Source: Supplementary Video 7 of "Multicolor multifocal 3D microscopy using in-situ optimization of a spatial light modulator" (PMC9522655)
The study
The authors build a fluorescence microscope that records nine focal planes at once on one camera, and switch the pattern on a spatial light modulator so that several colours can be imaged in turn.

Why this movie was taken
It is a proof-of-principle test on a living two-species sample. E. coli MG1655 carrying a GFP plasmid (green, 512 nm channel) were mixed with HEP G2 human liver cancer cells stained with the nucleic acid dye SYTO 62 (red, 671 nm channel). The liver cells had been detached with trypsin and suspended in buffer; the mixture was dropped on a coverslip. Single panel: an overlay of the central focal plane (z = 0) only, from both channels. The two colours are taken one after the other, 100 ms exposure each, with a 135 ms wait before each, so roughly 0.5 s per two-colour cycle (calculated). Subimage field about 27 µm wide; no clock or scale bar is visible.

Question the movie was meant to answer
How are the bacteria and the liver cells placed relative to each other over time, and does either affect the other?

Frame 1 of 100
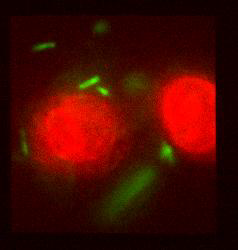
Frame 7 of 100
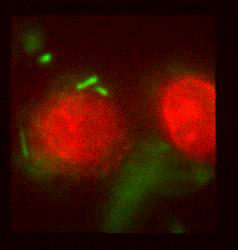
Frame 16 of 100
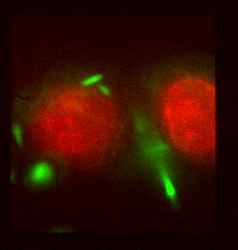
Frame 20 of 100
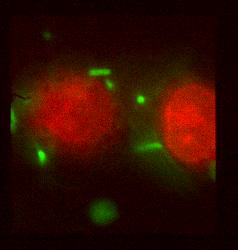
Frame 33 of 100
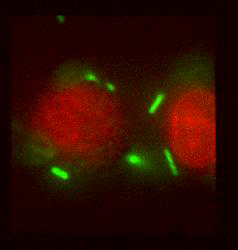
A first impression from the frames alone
Held bacteria sit off the SYTO 62 edge: the stained bodies may be mostly nuclei, with the true cell surface farther out. Seen: several long-held rods stay roughly 0.5-2 µm outside the strongly stained borders (the flanking rod, the upper rods on the left cell). In frames 20-29 a nearly end-on rod stays almost in place for about 4.5 s near the middle of the gap, with no stained surface touching it. In frame 1 the left body has a bright core and a fainter surround. Known: SYTO 62 binds nucleic acids and does not mark the plasma membrane, and rounded HepG2 cells are commonly larger than these bodies of about 10 µm. Inference: weakly stained cytoplasm, blebs or retraction fibres left by trypsin may fill part of the dark gap and hold bacteria. The two stained bodies could even be closely apposed cells. This changes what counts as contact, the movie's main question. Anchorage to glass is the main alternative.

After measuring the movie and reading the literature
Red bodies may be mostly cell nuclei
In one field with two dye-stained liver cells, most bacteria that stay put sit about 1-3 micrometres outside the bright edge, plausibly because the dye mainly lights up the nucleus, but no membrane marker was imaged to prove where the cell surface is.

The test that would settle this, a membrane dye or transmitted-light image, does not exist for these cells, and the coverslip plane is unmarked. What follows is one field with two cells.

The first reader's observation holds. The stained bodies are about 10-11 µm across. Of 34 held tracks, 32 have median offsets of at least 0.66 µm from the half-max edge; 19 lie at 0.5-2 µm and 13 beyond 2 µm. Tracks are not unique bacteria, and two lie closer than 0.5 µm. Detections are scarce until 0.66 µm outside and peak just beyond. One gap rod stays within 0.8 µm for frames 20-29, 2-4 µm from both bodies, tilting before it leaves.

The likeliest cause is ordinary: the dye marks nucleic acid, so the bright body is mainly nucleus. One of the two bodies, the right, has a crisp border and internal spots resembling nucleoli. The size fits nuclei of other detached cancer lines, whose cells are 1.4-1.6 times wider, though HepG2 was not measured there. The left body has a faint rim, in 11 of 12 directions early in the movie but only 32 of 120 tests in the nine-plane file; the right has 0 of 7 and 3 of 70, though 3-4 of 7 late in the movie. Gap red exceeds the summed tails in four of four windows, which uneven light could also produce.

Several results cut the other way. Many rods stand closer than the 2-3 µm expected from size ratios. The right body shows no early rim. Green haze is no outline, as it follows out-of-focus bacteria.

Glass anchorage is unlikely for rods that follow a body (upper rods, r 0.94-0.95), and at frames 80-99 held rods peak in planes about four steps apart. For the gap rod it stays open: 7 of 11 rods, it among them, peak at +2 or +3, with an index biased by tile brightness, and it follows neither body closely.

The bodies move in opposite directions in frames 15-20, so that motion is not stage drift. Two tracks lag the left body at slope 0.6, but two others follow at 0.85-0.97, so a nucleus sliding within its cell is only a possibility.

The paper calls the stained bodies cells and does not separate dye edge from membrane; Fig. 6c shows the offset and Fig. 6d renders the dye as the cell. This is a useful caution about what counts as contact in this movie. Filled gap, touching cells and the holding mechanism are all untested.

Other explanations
Anchorage to glass: about 0.1 for held rods in general, 0.3 for the gap rod. For: the focus index peaks at +2 or +3 in 7 of 11 rods measured, including the gap rod (3 of 3 windows), left flank, right-body rod and lower-left rod, so a shared plane in frames 1-54 is not excluded; the gap rod follows neither body well (r 0.55 left, -0.33 right), and a later gap rod (frames 31-47) follows neither (r -0.15 and 0.01). The index also favours dim tiles (+2, -1), so it is weak. Against: at frames 80-99 two gap rods peak at -1 and fall to 0.25-0.29 at +3 while the lower-left rod peaks at +3; upper rods move with the left body (r 0.94-0.95); a round nucleus sharpest near z=0 puts glass a nuclear radius away (inference; plane spacing for this dataset was not found).

Optical offset with whole-cell staining (about 0.2): blur, rod radius and threshold could explain offsets below about 1 µm, but hardly the 13 tracks above 2 µm, though those could be rods not attached to a cell.

Tether by flagella, fimbriae, blebs or retraction fibres beyond a complete stained outline (about 0.1): nothing seen, nothing excluded.

Projection of rods above or below the equator adds uncertainty to all distances.

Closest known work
PMC8224973 (opened): imaging flow cytometry of five suspended lines with a nuclear dye plus brightfield; nuclei are 0.64-0.73 of cell diameter in four cancer lines and 0.53 in a non-malignant one. Same: nuclear dye falls micrometres short of the outline of detached cells. Different: DRAQ5 not SYTO 62, no HepG2, no bacteria. Left as new: only the application to this movie, the measured offsets of held bacteria. Not opened: PMC5056391 (nucleus and nucleolus stain), PMC2865769 and PMC2797515 (E. coli fimbrial adhesion). Searches showed no paper on stand-off of bacteria from SYTO-stained cells.

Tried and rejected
Green haze as a cell outline: varies with out-of-focus bacteria. Closest approach of swimmers as a surface probe: near-edge detections are mostly dim and unsharp. Red halo as proof of cytoplasm: nucleus-only and thin-cytoplasm models are too alike without the true PSF. Focus plane as proof against glass: index biased by tile brightness, and the upper-pair rods returned one and the same peak, so they count once. Nuclear sliding as a finding: only 2 of 4 well-correlated left-body tracks show slope 0.6. First tile registration hit its scale bound and was redone.

